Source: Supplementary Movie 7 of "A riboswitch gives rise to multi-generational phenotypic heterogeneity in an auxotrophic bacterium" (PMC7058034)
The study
The authors ask how Lactococcus lactis, a lactic acid bacterium that cannot make methionine, regulates the met operon, which encodes its high-affinity methionine transporter. They use a fluorescent promoter reporter, regulator mutants and different media, in single cells and colonies.

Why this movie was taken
It tests an input to one candidate regulator, the transcription factor CmhR. In related streptococci, homocysteine helps the equivalent regulator bind its promoter. Strain L. lactis Pmet-gfp (otherwise wild type, MG1363) grows at 30 °C on a thin agarose layer of chemically defined medium with low methionine (0.025 mM) plus 0.27 mM L-homocysteine. Single panel: phase-contrast/bright-field overlaid with green fluorescence. Green is GFP made from the met promoter; brighter means higher met expression. The methods give one image every 10 min for 20 h, but the file has 172 frames, so its exact timing is unsure. No clock or scale bar is visible in the frames checked.

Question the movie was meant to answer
With homocysteine added at low methionine, how is met promoter activity distributed among cells and their descendants as they grow?

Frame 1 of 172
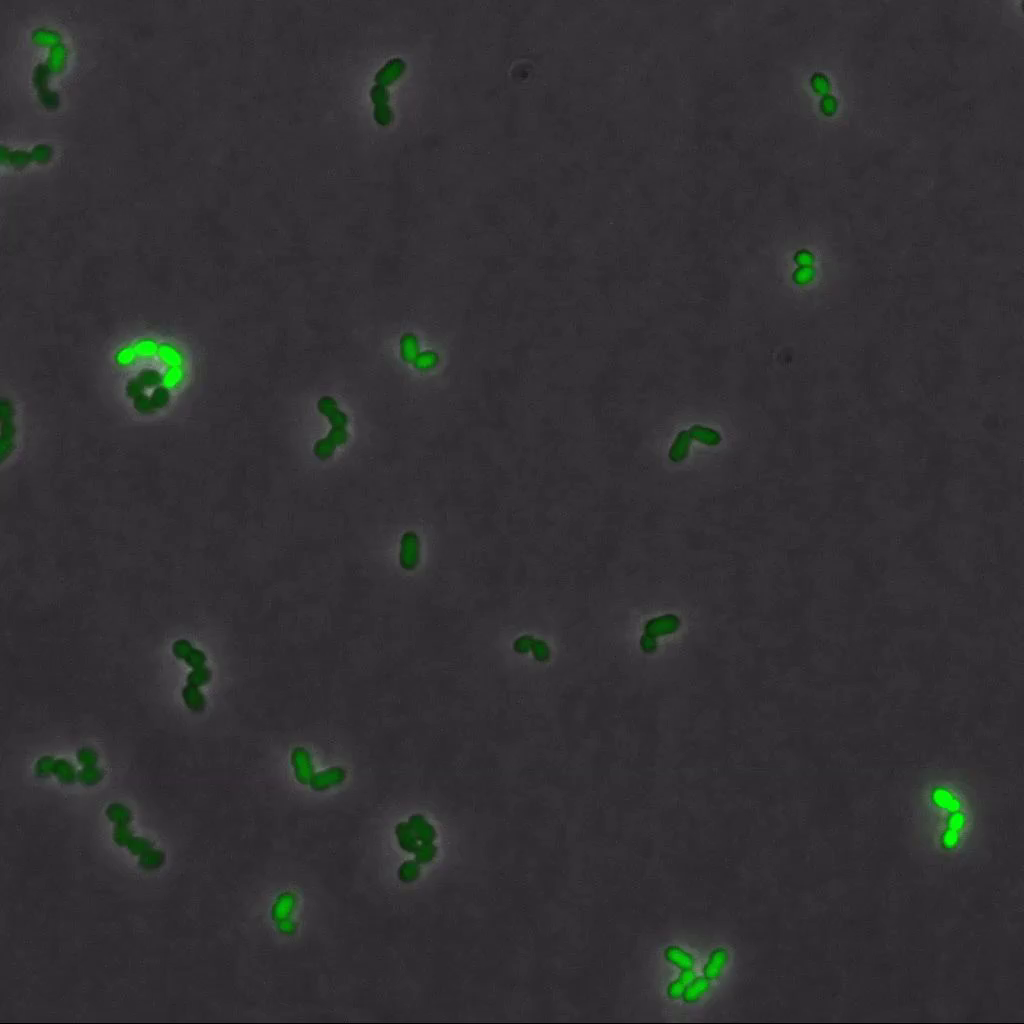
The met promoter is already unevenly active at the start: these founders carry very different amounts of GFP, so the population is mixed before growth on the agarose can be judged. *L. lactis* is an ovoid coccus that divides across its long axis, and sisters often stay attached, giving the pairs and short chains here. Because it cannot make methionine, it must import it, and the met operon encodes the high-affinity transporter for that. Low methionine should favour expression. Homocysteine helps the CmhR-type regulator bind its promoter in related streptococci, so the experiment asks whether supplying it here drives all cells on or leaves them divided.

Most founders are dim, at a level that could be basal expression or autofluorescence. A few groups, mainly pairs and one loose cluster, are intermediate, and two chains of about four cells are very bright. One bright chain touches an equally well-fed ring of dim cells, so local medium alone is unlikely to explain the difference. Brightness is mostly shared within a chain, as expected if sisters inherit GFP or promoter state, though one chain has two brighter and two dimmer cells. GFP is typically stable, so this signal probably reflects preculture history; later growth must separate dilution from new synthesis.

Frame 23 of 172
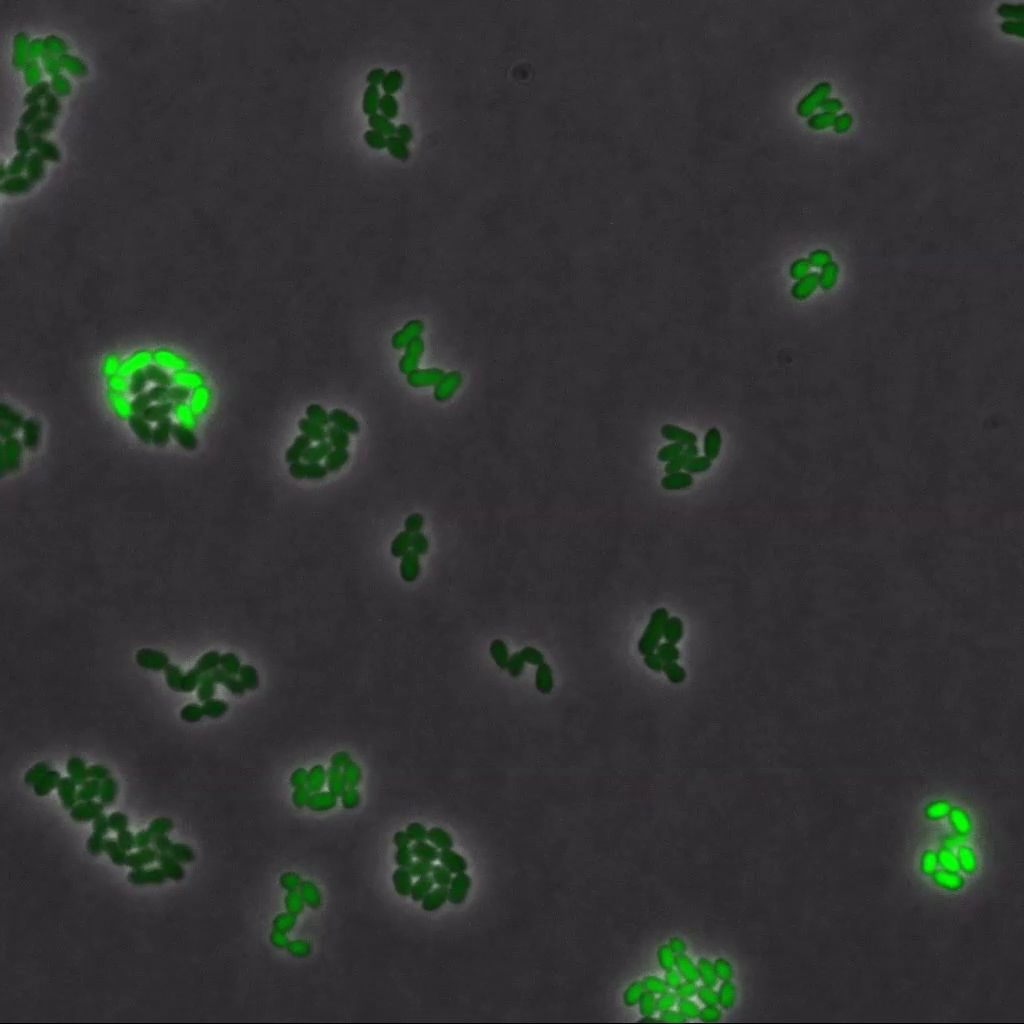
The founders are growing into microcolonies, and each lineage is passing on its own level of met expression: most have gone through about one to two doublings, and no dim lineage has visibly switched on. The clearest case is the mixed chain near the edge, where the two brighter cells have produced a brighter clump and the two dimmer cells a dim one, which has now run into the offspring of a separate dim chain. In the touching pair of chains, bright descendants wrap around dim ones on shared medium with no intermediate cells between them, and both sides have multiplied similarly, so neither state carries an obvious growth cost yet.

Inheriting old GFP should halve the signal at each doubling. Every class has faded, but by less than that. The isolated bright chain lost about a quarter to a third of its signal by frame 20, while doubling about twice, and then began to recover. The loose cluster and the intermediate pairs lost about 15 to 30%, and some dim colonies up to a third. Part of the founders' GFP therefore was preculture carry-over, but the bright and intermediate lineages must also be making new GFP. So far, added homocysteine has not driven every cell on.

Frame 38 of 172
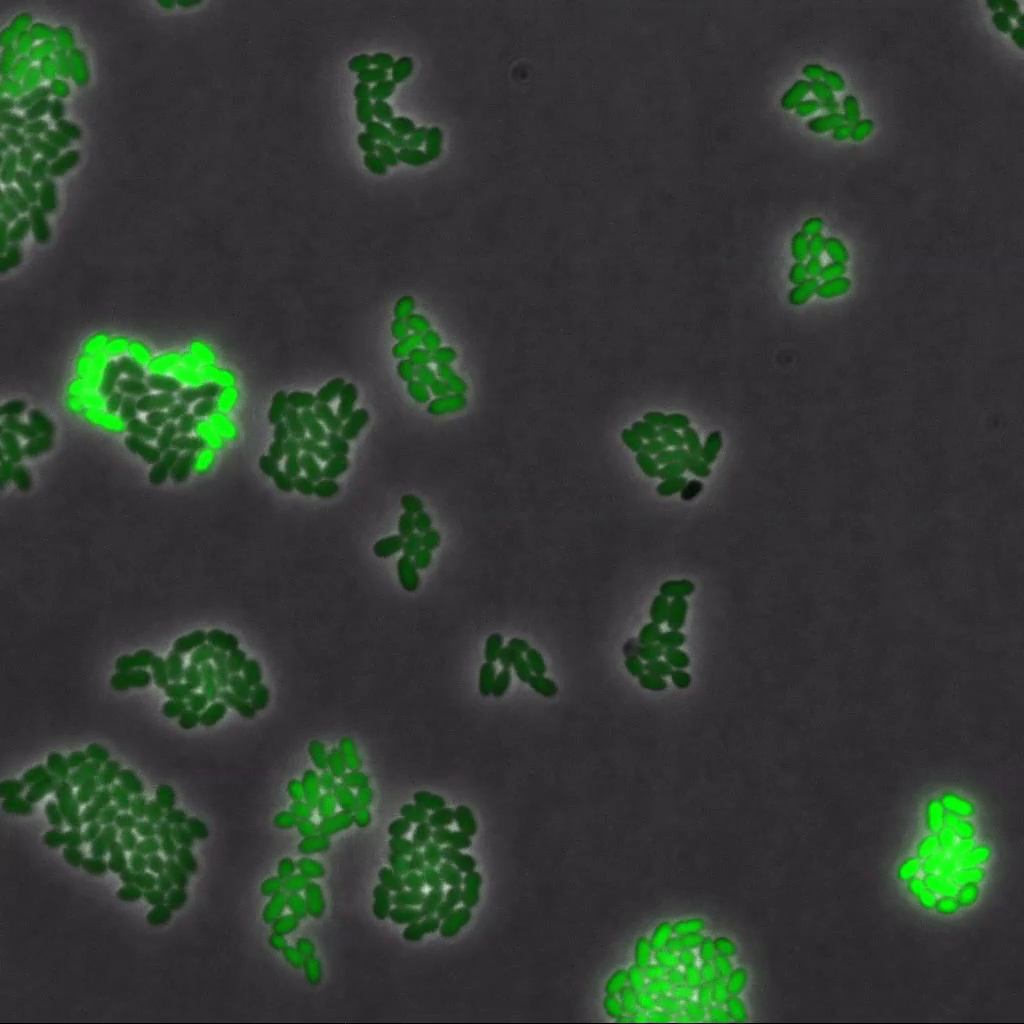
The lineages are holding their own met promoter levels through roughly another doubling, so expression is being actively maintained as cells divide. In the two-chain colony, bright and dim cells have each about doubled, yet the boundary stays sharp and no cell has visibly crossed it. The bright descendants remain near display saturation, and the loose cluster is brighter than before. Dilution alone would have halved both, so these cells must be making new GFP, though crowding adds some glow.

The intermediate colonies have stopped fading and hold or slightly gain signal while doubling or more, so their synthesis now at least matches dilution. Expression therefore looks graded between lineages rather than simply on or off, and homocysteine has still not recruited the dim ones.

Two cells in dim colonies have lost their green signal, one turning dark and one grey. They have probably died and leaked their contents; this suggests that the dim level is real cellular fluorescence, whether basal GFP or autofluorescence.

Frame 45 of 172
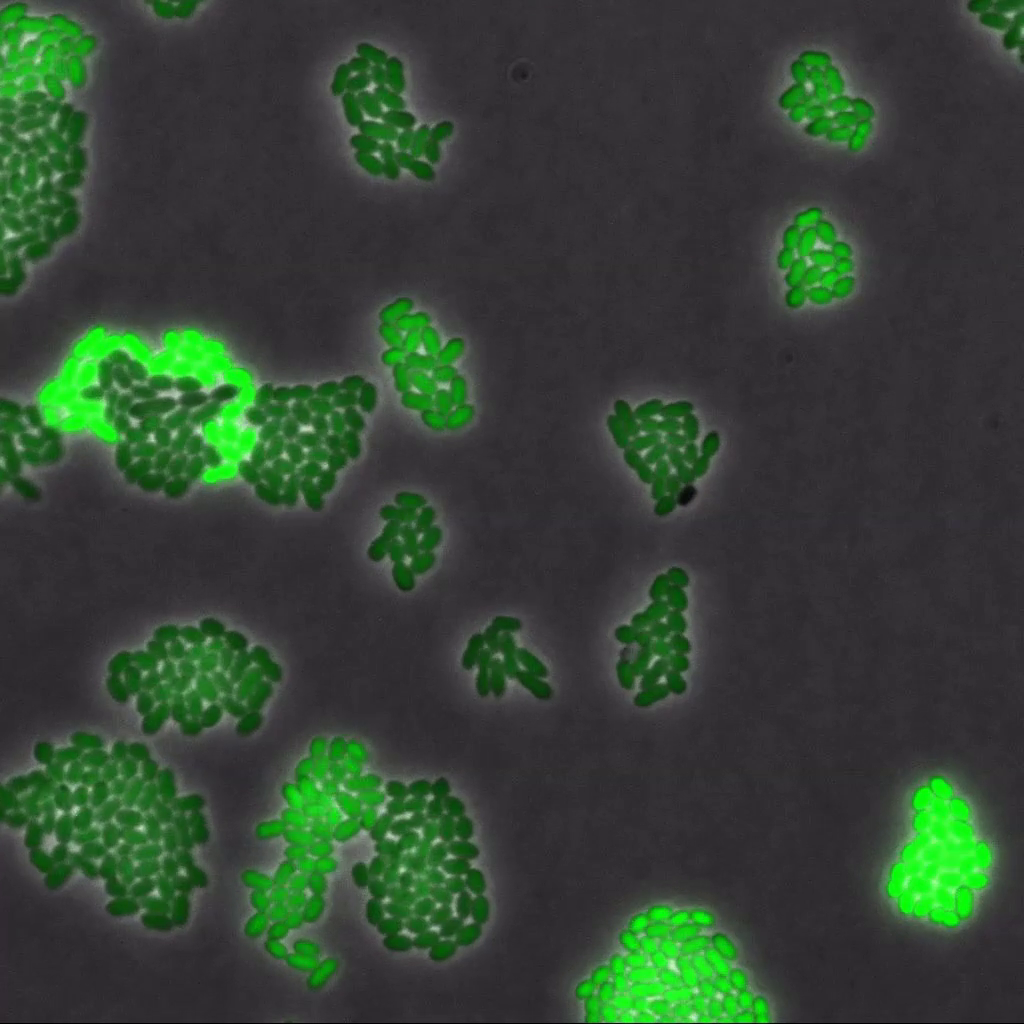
Separate lineages are now growing into contact, and each keeps its own met promoter level. The bright arm of the two-chain colony has met the neighbouring dim colony, so very bright cells are wedged between two dim populations, and no dim cell beside them has jumped to the bright level. The two intermediate clumps have joined each other and now abut a dim colony, again with a clear border. Neighbours share nearly the same methionine and homocysteine, so the difference is probably held inside each lineage rather than set by a local signal. Contact is recent, however, and GFP takes time to accumulate.

Bright, intermediate and dim cells have all kept dividing, by roughly half a doubling, so the bright lineages' sustained signal still points to ongoing GFP synthesis. Dim lineages are now brightening too, by about 15 to 30%, and this includes rim cells of small isolated colonies, where glow from packed neighbours should be weak. The dark cell on a dim colony's rim has not brightened with them, which points to real fluorescence gained by living cells. The dim state is therefore not fixed at one level: it drifts up modestly in all dim lineages together, perhaps as methionine runs down, while staying far below the others. The dark cell has not grown either, supporting death.

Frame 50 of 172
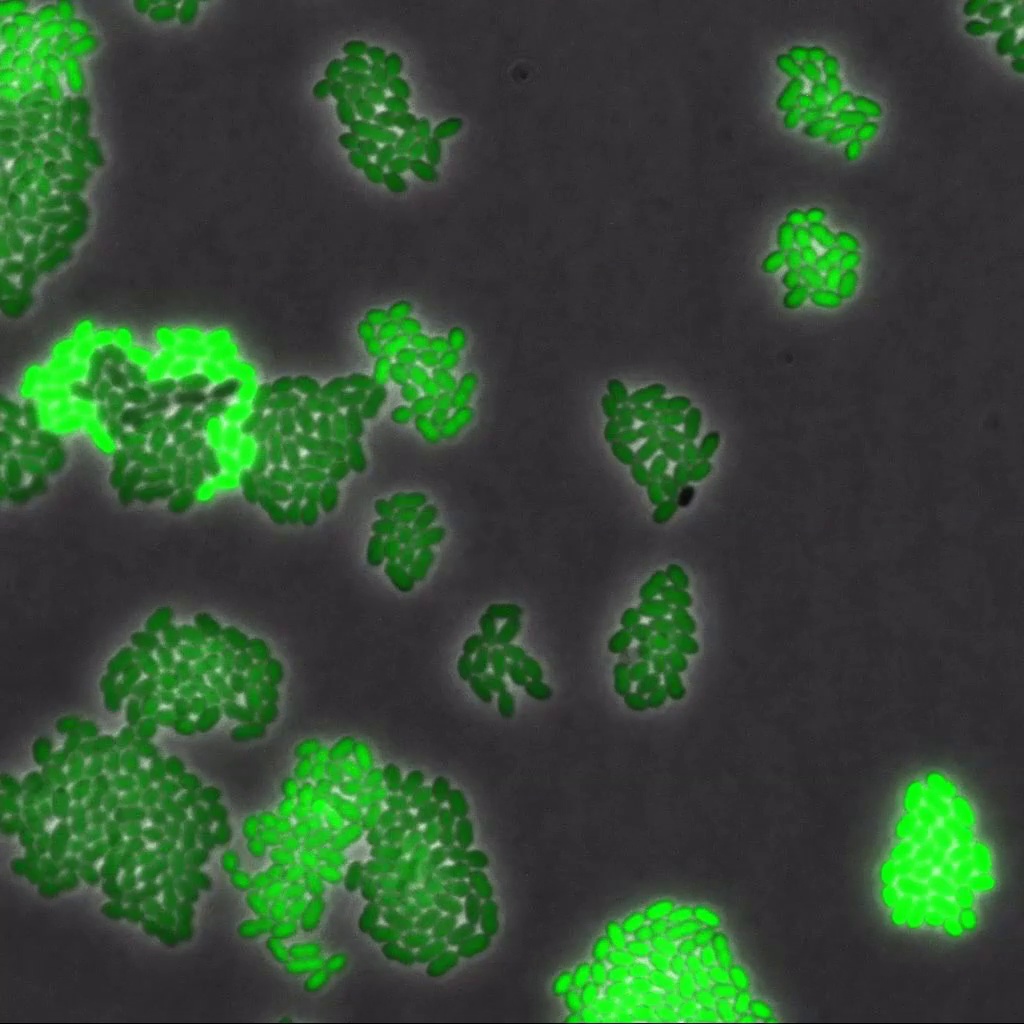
The lineages keep their separate met promoter states as more of them grow into contact, but all are gaining GFP. An intermediate lineage now touches the dim colony beside the two-chain colony, and two dim colonies have joined. Dim cells pressed against the bright arms since the last note have not turned bright, which strengthens the case that the state is held within the lineage, although a slow response is still possible.

Growth continues in all classes, by perhaps a quarter to a third of a doubling. Cells in the intermediate colonies' centres gain about a fifth to a quarter in signal, and dim lineages gain another tenth or so, again including rim cells of the smallest isolated colonies. GFP synthesis therefore now exceeds dilution in dim lineages as well as in those already active. A rise shared by every lineage looks like a common physiological change, such as falling methionine, layered on top of the inherited differences; it is not individual dim cells switching to the bright state. One patch in the joined intermediate colony is especially bright, but cells overlapping there could explain it without stronger expression.

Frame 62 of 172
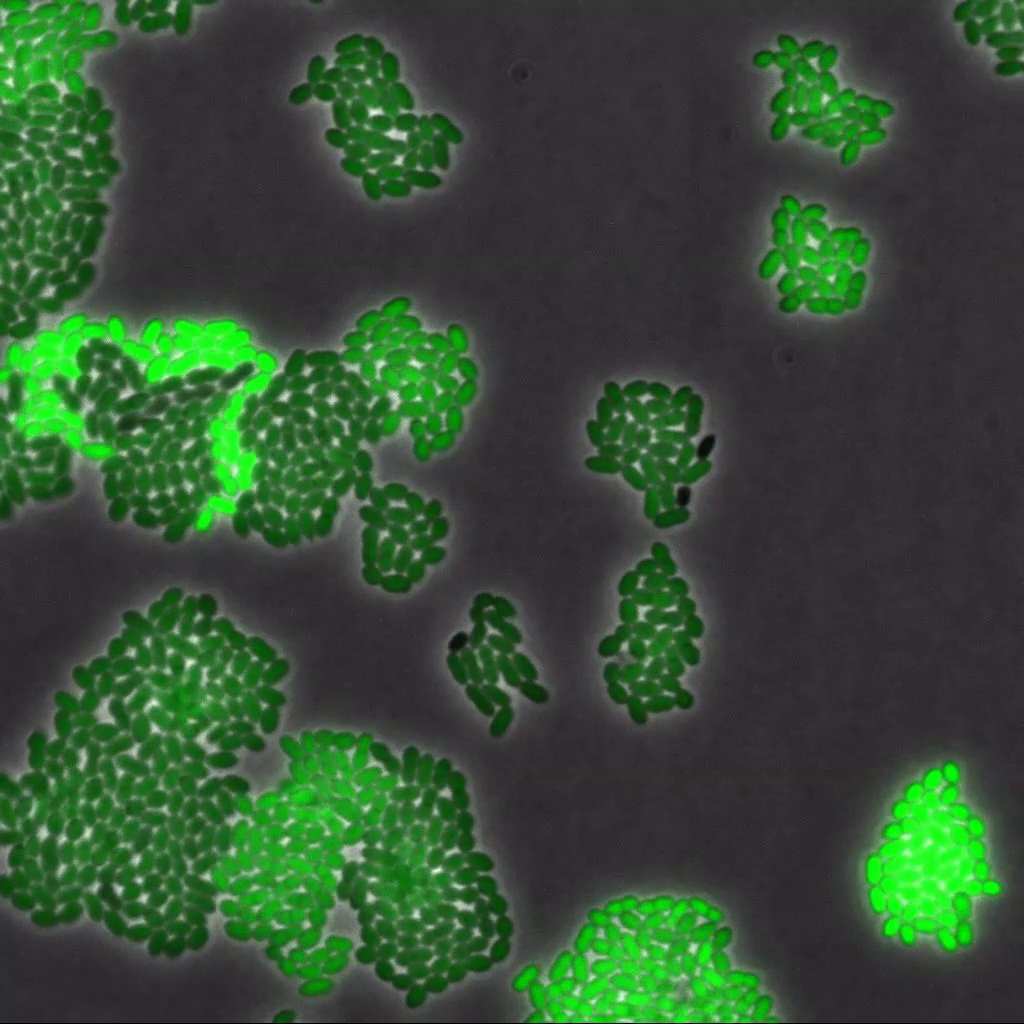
The met promoter lineages stay separate, but GFP peaks in every class early in this interval and then falls as growth stops. Dim and intermediate cells gain a little more until about frame 53, then darken; the bright arms lose their glow later, partly because display saturation hides the start, so single cells now stand out. Colonies add only about 0.15 to 0.6 of a doubling, and over the last few frames isolated colonies expand by only a few percent.

Dilution is too small to be the main cause: from frame 56 to 62 an isolated intermediate colony lost about a quarter of its signal while its area grew about 4%. Because all classes fade together, a shared cause is likelier than a regulatory switch. Lactic acid may be lowering cell pH and quenching GFP while synthesis stalls. Photobleaching that is no longer offset by new GFP could look the same, so this cannot be read as promoter shutdown.

Dim cells pressed against the bright arms still have not turned bright. Two large dim colonies have developed greener, blurred central patches, about one and a half times the colony's usual level or slightly more; cells stacking into a second layer would explain these, although local switching cannot be excluded. Two more cells, each at the edge of a dim colony, turned dark and probably died, a few among hundreds.

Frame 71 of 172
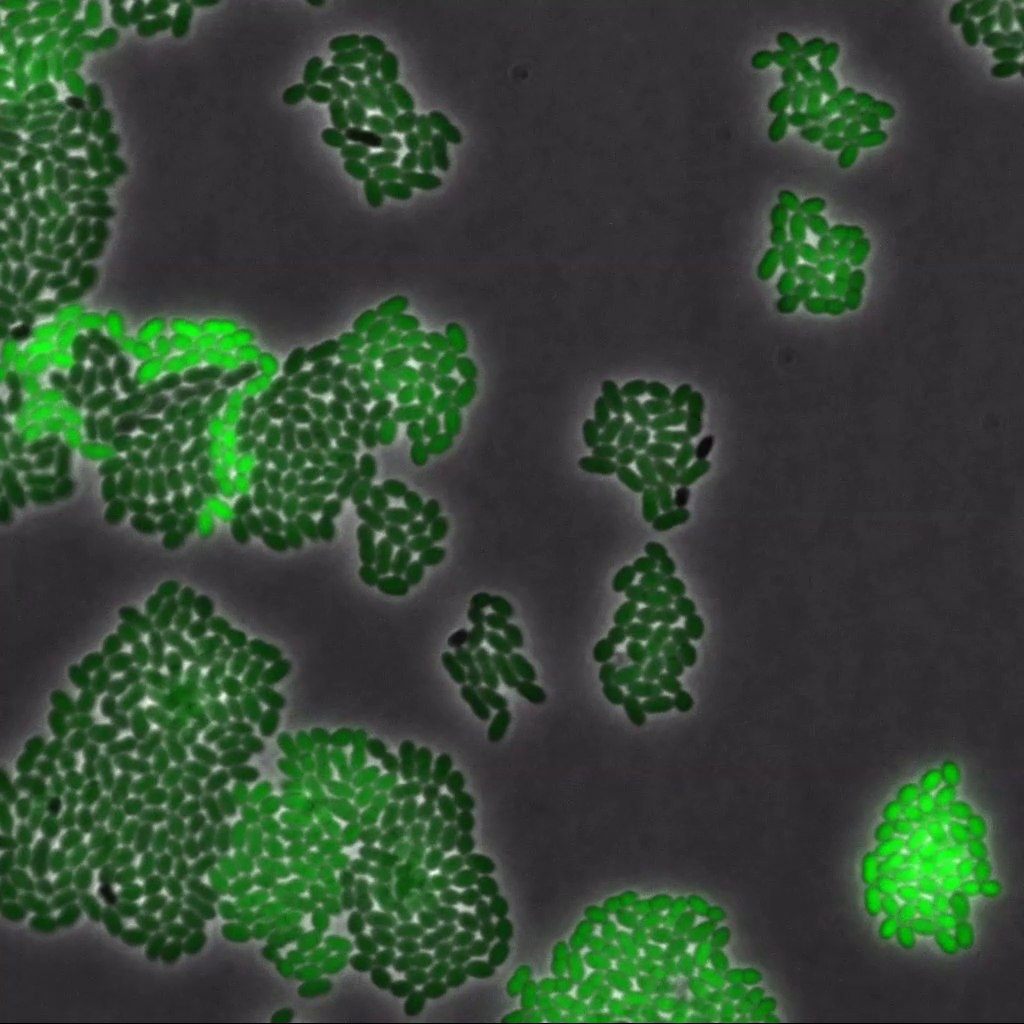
Growth has stopped in the colonies that can be measured, yet GFP keeps fading in every lineage, so dilution by division is excluded as the cause. Colony outlines and most cell positions have barely changed, while bright cells have lost about a quarter of their displayed signal and intermediate and dim cells about a third. Falling pH fits cells that stay intact but grow dimmer: in this species GFP dims as the cytoplasm acidifies, and sugar-starved stationary cells no longer hold a pH gradient (PMC8719527). Photobleaching fits equally well, and GFP breakdown is possible. None of these requires the met promoter to shut off.

The ranking between lineages survives arrest, with sharp borders beside the bright arms. Dim cells still have not reached the bright state, but that is now a weaker test, because cells that have stopped growing may make little new GFP.

About half a dozen more cells have turned dark and probably died, including an attached pair in an isolated dim colony. They lie within or at the edges of dim areas, but dim cells are the majority, so this does not show that low met expression costs survival.

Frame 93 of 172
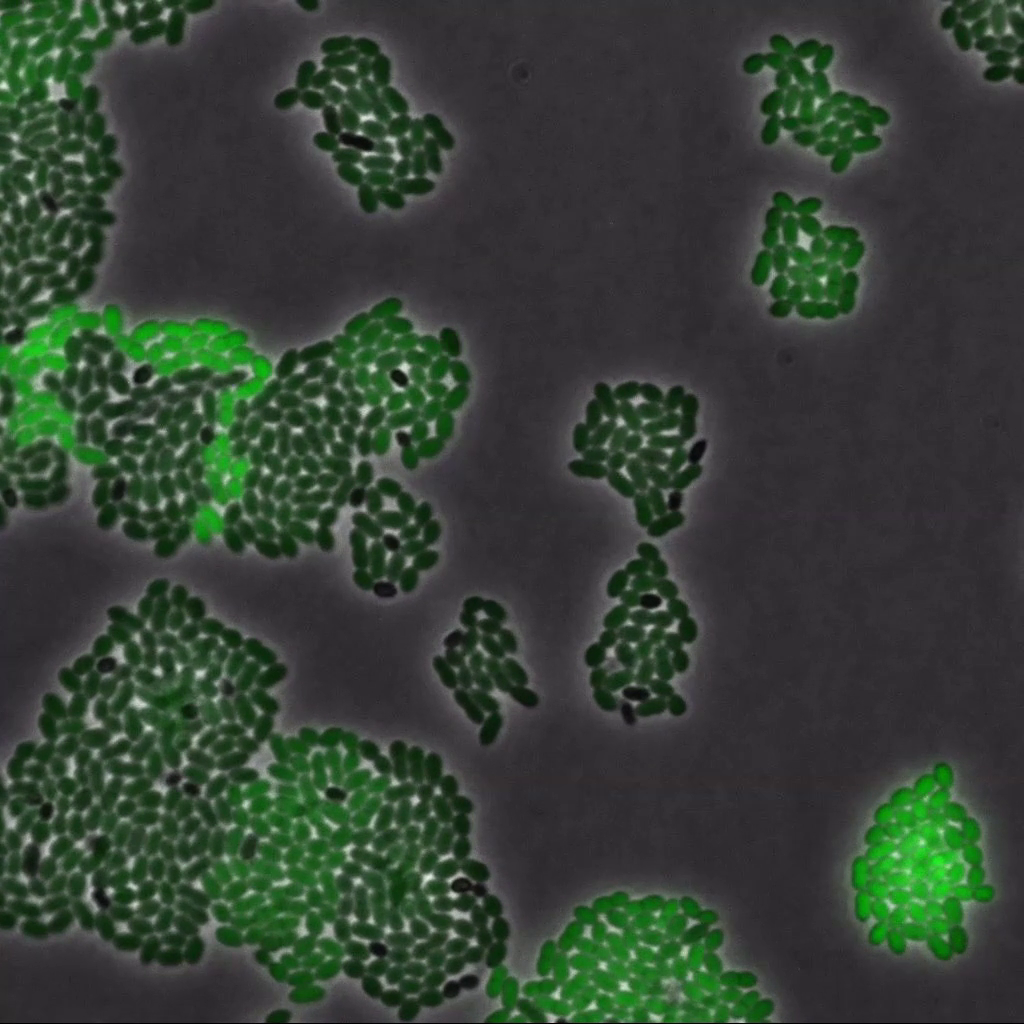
The lineages are now in growth arrest, and the main new process is cells failing one at a time. Roughly two dozen more have turned dark, scattered in time and place among neighbours that dim only slowly. They no longer come only from dim areas: several lie inside intermediate lineages, and two at the edges of the bright arms appear to have been bright cells. High met expression therefore gives no complete protection, although the isolated bright colony has no obvious losses.

Most dark cells keep a dense body and intact outline, so lysis with leakage, which I suggested earlier, is not required. Starved cells may be unable to export protons, letting cytoplasmic pH collapse and quench GFP; membrane damage and death remain plausible.

GFP keeps fading across all lineages without visible growth, so gradual acidification or photobleaching still fits. The brightness ranking and sharp borders persist, and no dim lineage has switched on. This probably preserves expression differences established during growth, and says little about current promoter activity.

